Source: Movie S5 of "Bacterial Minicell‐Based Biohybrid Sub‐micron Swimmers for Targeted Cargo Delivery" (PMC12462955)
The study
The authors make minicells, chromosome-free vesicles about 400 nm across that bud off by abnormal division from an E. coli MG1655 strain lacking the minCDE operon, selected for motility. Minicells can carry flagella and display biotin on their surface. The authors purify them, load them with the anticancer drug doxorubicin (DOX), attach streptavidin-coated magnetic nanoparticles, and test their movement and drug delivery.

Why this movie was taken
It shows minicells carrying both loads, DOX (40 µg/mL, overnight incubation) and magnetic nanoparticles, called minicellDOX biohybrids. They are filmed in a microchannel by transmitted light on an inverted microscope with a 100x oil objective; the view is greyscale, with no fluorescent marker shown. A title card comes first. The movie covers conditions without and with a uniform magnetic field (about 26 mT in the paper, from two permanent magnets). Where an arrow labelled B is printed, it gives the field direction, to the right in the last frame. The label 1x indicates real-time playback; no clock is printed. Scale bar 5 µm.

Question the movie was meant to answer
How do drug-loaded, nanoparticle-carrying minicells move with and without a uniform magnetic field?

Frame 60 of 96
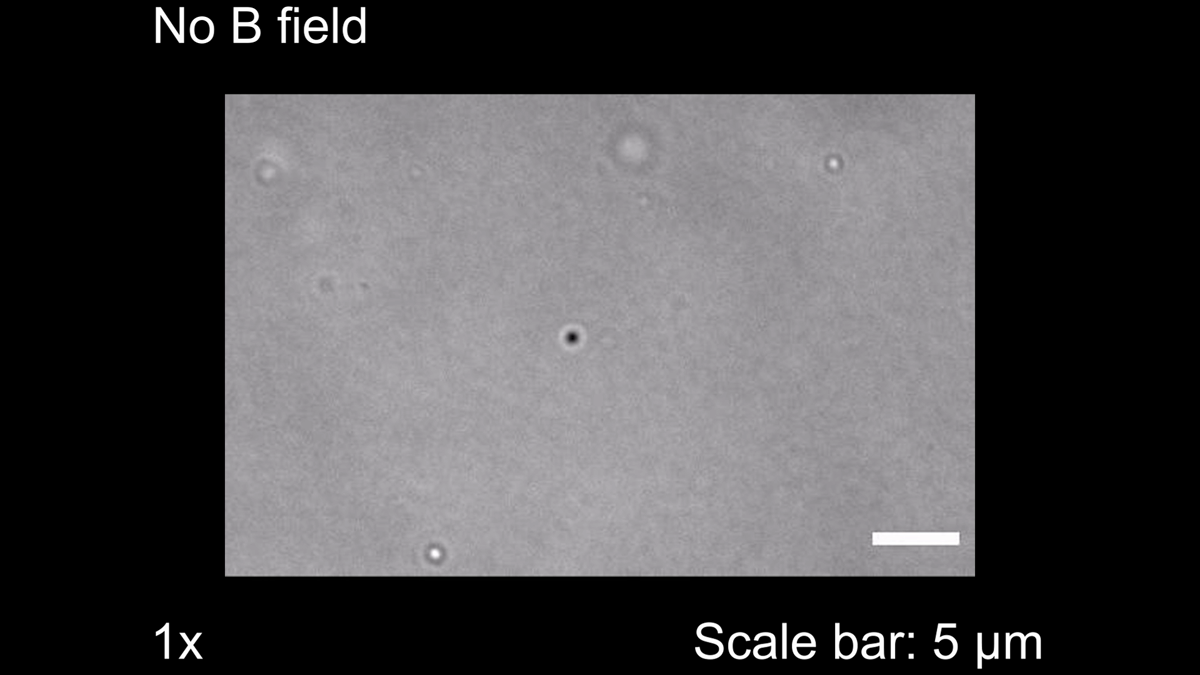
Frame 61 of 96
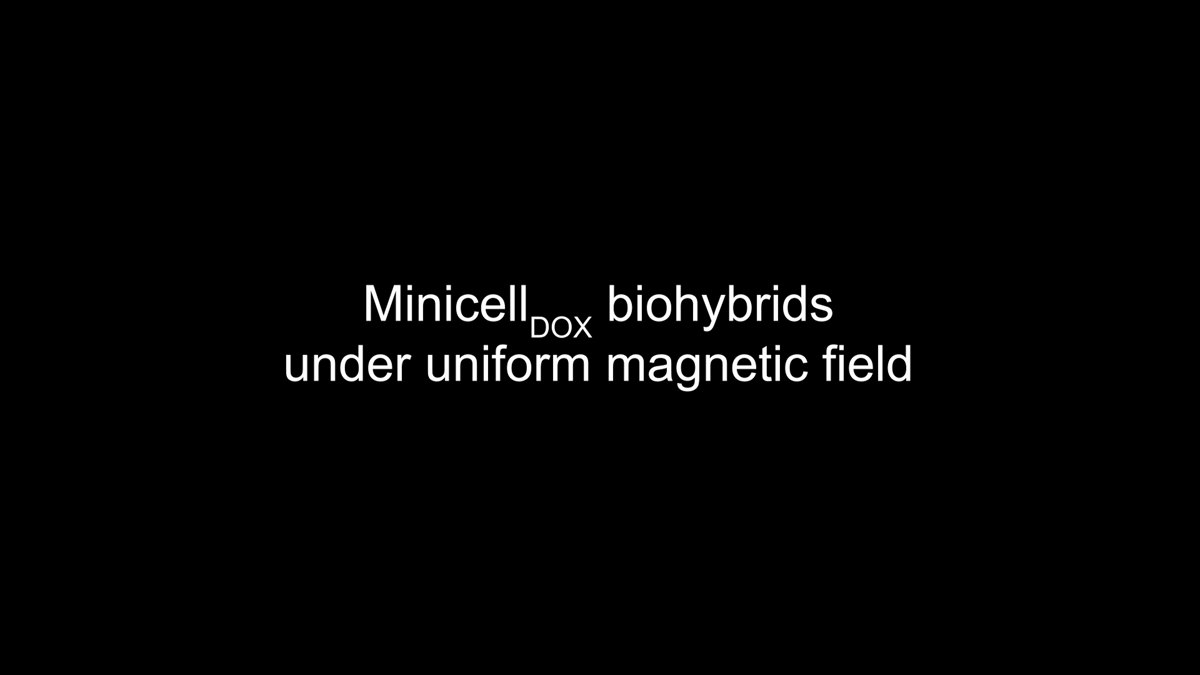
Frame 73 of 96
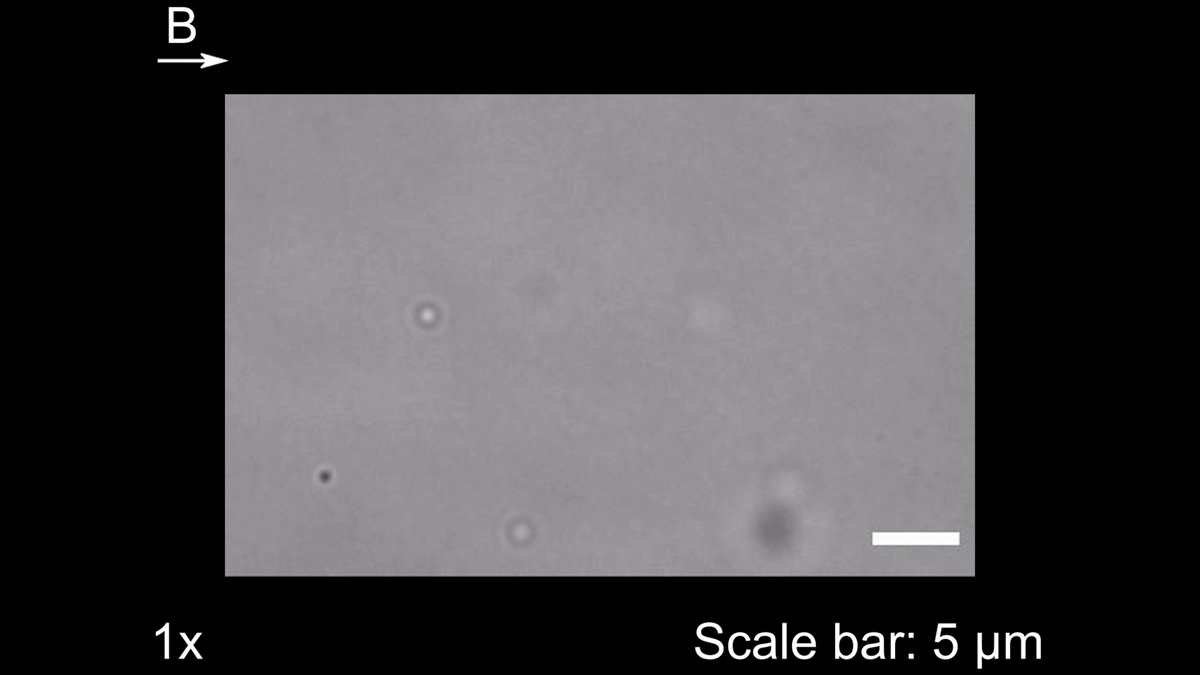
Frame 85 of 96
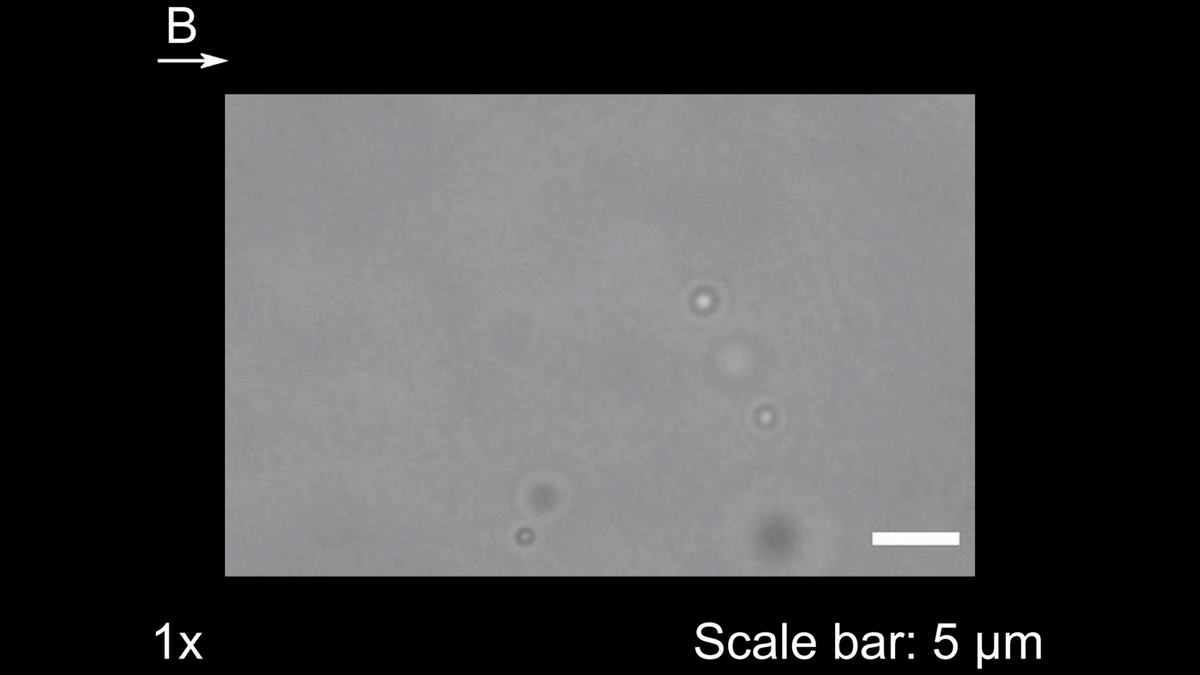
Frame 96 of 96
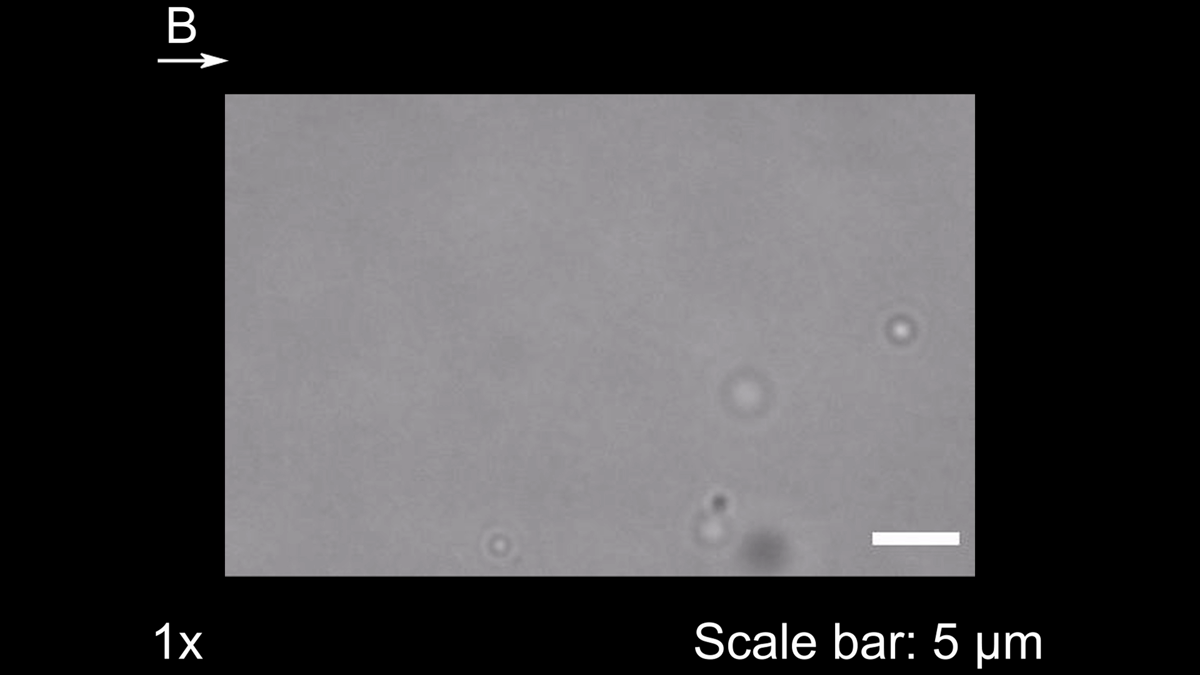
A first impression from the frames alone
A minicell shuttles across the field and reverses: a possible 'transverse' swimmer whose magnetic axis lies across its thrust. Seen: the body moves about 4-5 µm almost perpendicular to B (about frames 77-85), turns round by frame 87, then goes about 7 µm back. Both legs lie within about 20° of the perpendicular to B, and the return leg speeds up to roughly the per-frame speed of the aligned swimmers. It also passes through focus. My notes called it poorly magnetised. Another reading is inference: scattered biotin sites could leave its net magnetic moment roughly perpendicular to the flagellar thrust. The field would then confine it to the plane across B, free to spin about B and so change depth, and a motor reversal or half turn about B would send it back. A biohybrid population would then include with-field, against-field and across-field swimmers. One body only, and weak drift down the view after about frame 82 may help the return leg.

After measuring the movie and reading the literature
One minicell loops across the magnetic field
One of seven tracked bodies in a magnetic-field clip, a swimming drug-loaded minicell, went up and back at nearly right angles to the field while also changing depth, but a minicell that simply feels the field weakly could look the same.

The test that would decide this, rotating B under the same body, cannot be run: B is fixed in this clip. The nearest substitute, Movie S3, gave no clear support (0 of 5 tracks clear, 1 ambiguous, 2 against).

Magnetic nanoparticles should make a swimming minicell travel along a field line. Of seven bodies in the S5 field clip, two do; one does something else. Tracked by hand-seeded centroids, it drifts slightly down the view, swims 5.9 µm up (frames 76-87), turns, and swims 7.2 µm down (87-96). The legs lie 20° and 18° from the perpendicular to B, so the first reader's description holds. Two corrections apply. Subtracting the average drift of three slow bodies makes the legs equally fast, 0.66 and 0.68 µm per frame. And both legs lean against B. Passive motion is excluded: each leg is 7-8 SD beyond the spread of slow neighbours.

From ring size, uncalibrated, depth turns at about frames 81 and 91, whereas height turns at 76 and 87: about a quarter cycle apart, as in one turn of a loop around B. A minicell with its magnetic axis steeply across its thrust would do this. MC-1 magnetotactic cocci with a perpendicular moment make hyper-helices of similar size, and simulations with inclined moments agree. Against it, the x-y track prefers a 25-frame period and depth 20, and the magnetisation loop shows little remanence, so an induced easy axis would be needed. Neither magnetisation nor flagella of this body can be seen.

One body, about one cycle, picked after the fact is weak evidence. In simulations of unmagnetised swimmers, 2-4% of large swings lie this close to the perpendicular, and 0-5% of reversals (8.5% for a free helix) have both legs within 20°. In S3, X2 kept its course across the field after B turned, and Z1 turned the wrong way, so poorly responding swimmers exist. X1 headed 62-79° from B before a turn and 78-88° afterwards, but passed through 40° and 134° between and was already curving that way. One slow body also turns round without field.

The paper describes S5 as controlled, unidirectional movement and plots only mean speeds; I found no across-field swimmer in the passages and figures viewed.

I judge weak magnetisation with ordinary turning likeliest (62%), an inclined-axis loop plausible (25%), a sharp tumble less so (11%). A population of 'transverse' swimmers is not shown. Calibrated 3D tracking through a field rotation would settle it.

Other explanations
1. Looping or helical swimmer whose magnetic easy axis is steeply inclined to its thrust (the first reader's idea, refined). About 25%. For: quarter-phase y-depth relation, net -x drift, major axis near the perpendicular (a true y-z loop with the measured Brownian noise gives 0.5-12°). In S3, X1 headed 62-79° from B before the turn and 78-88° afterwards. Against: X1's angle was already falling steadily (79 to 62°), was 40° then 117-134° during the turn, and X1 fits steady clockwise curving; X2 and Z1 fail the rotation test; one cycle only; x-y and depth prefer different periods (25 and 20 frames); depth uncalibrated. The magnetisation loop shows little remanence by eye (Figure 3c), so an induced easy axis would be needed, which was not tested.
2. Sharp motor reversal or tumble between straight runs. About 11%. A piecewise-linear track fits slightly worse than a sinusoid (rms 0.31 vs 0.25 µm, but the sinusoid period was also fitted); vertical speed falls gradually at 81-87. A turnaround of about 150° also occurs in one slow automatic track without field, so a reversal needs no field.
3. Flow, drift or Brownian motion alone. About 2%: slow neighbours drift only down the view and cannot make the upward leg.
4. Contact with the large blurred body: negligible; they overlap in projection only at frames 73-78 and it is strongly out of focus.

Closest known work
Nearest, opened in passages: PMC7010408. MC-1 magnetotactic cocci, modelled with a magnetic moment perpendicular to the flagellar bisector, swim in large hyper-helices in a strong field, experimental diameter about 4.2 µm. Same: across-thrust magnetic axis as proposed, and loop size of the same order (5.7 µm or somewhat more here). Different: natural cell with a magnetosome chain, two bundles, much faster, net advance large compared with the loop.
PMC7987682 (opened, passages): simulated spherical bacterium with inclined moment; helix radius rises and velocity along the field falls with inclination. Same geometry; a simulation, not a biohybrid.
PMC3906569 (opened, passages): helical swimming of rod-shaped magnetotactic bacteria; less close.
PMC9286503 (opened, one passage returned): magnetic bacterial biohybrids move along the field; nothing on across-field swimmers in that passage.
PMC12203475 (not opened): motile minicells and minicell biohybrids.
Left as new: only the possibility of this in a nanoparticle-coated minicell, unproven.

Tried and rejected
Passive motion and drift: rejected. Spliced or repeated frames: none. A true speed-up on the return leg: disappears after subtracting the mean drift of three slow bodies. S2 field clip automatic tracking: about 160 detections per frame, discarded, so no evidence of absence. The bottom body's tracker in S5 locked on to the frame edge and was not used. S3 rotation test on five hand-chosen tracks: X2 and Z1 against, X1 ambiguous, Y1 with B, Y2 against B. Speeds are per frame because the frame rate is not printed.

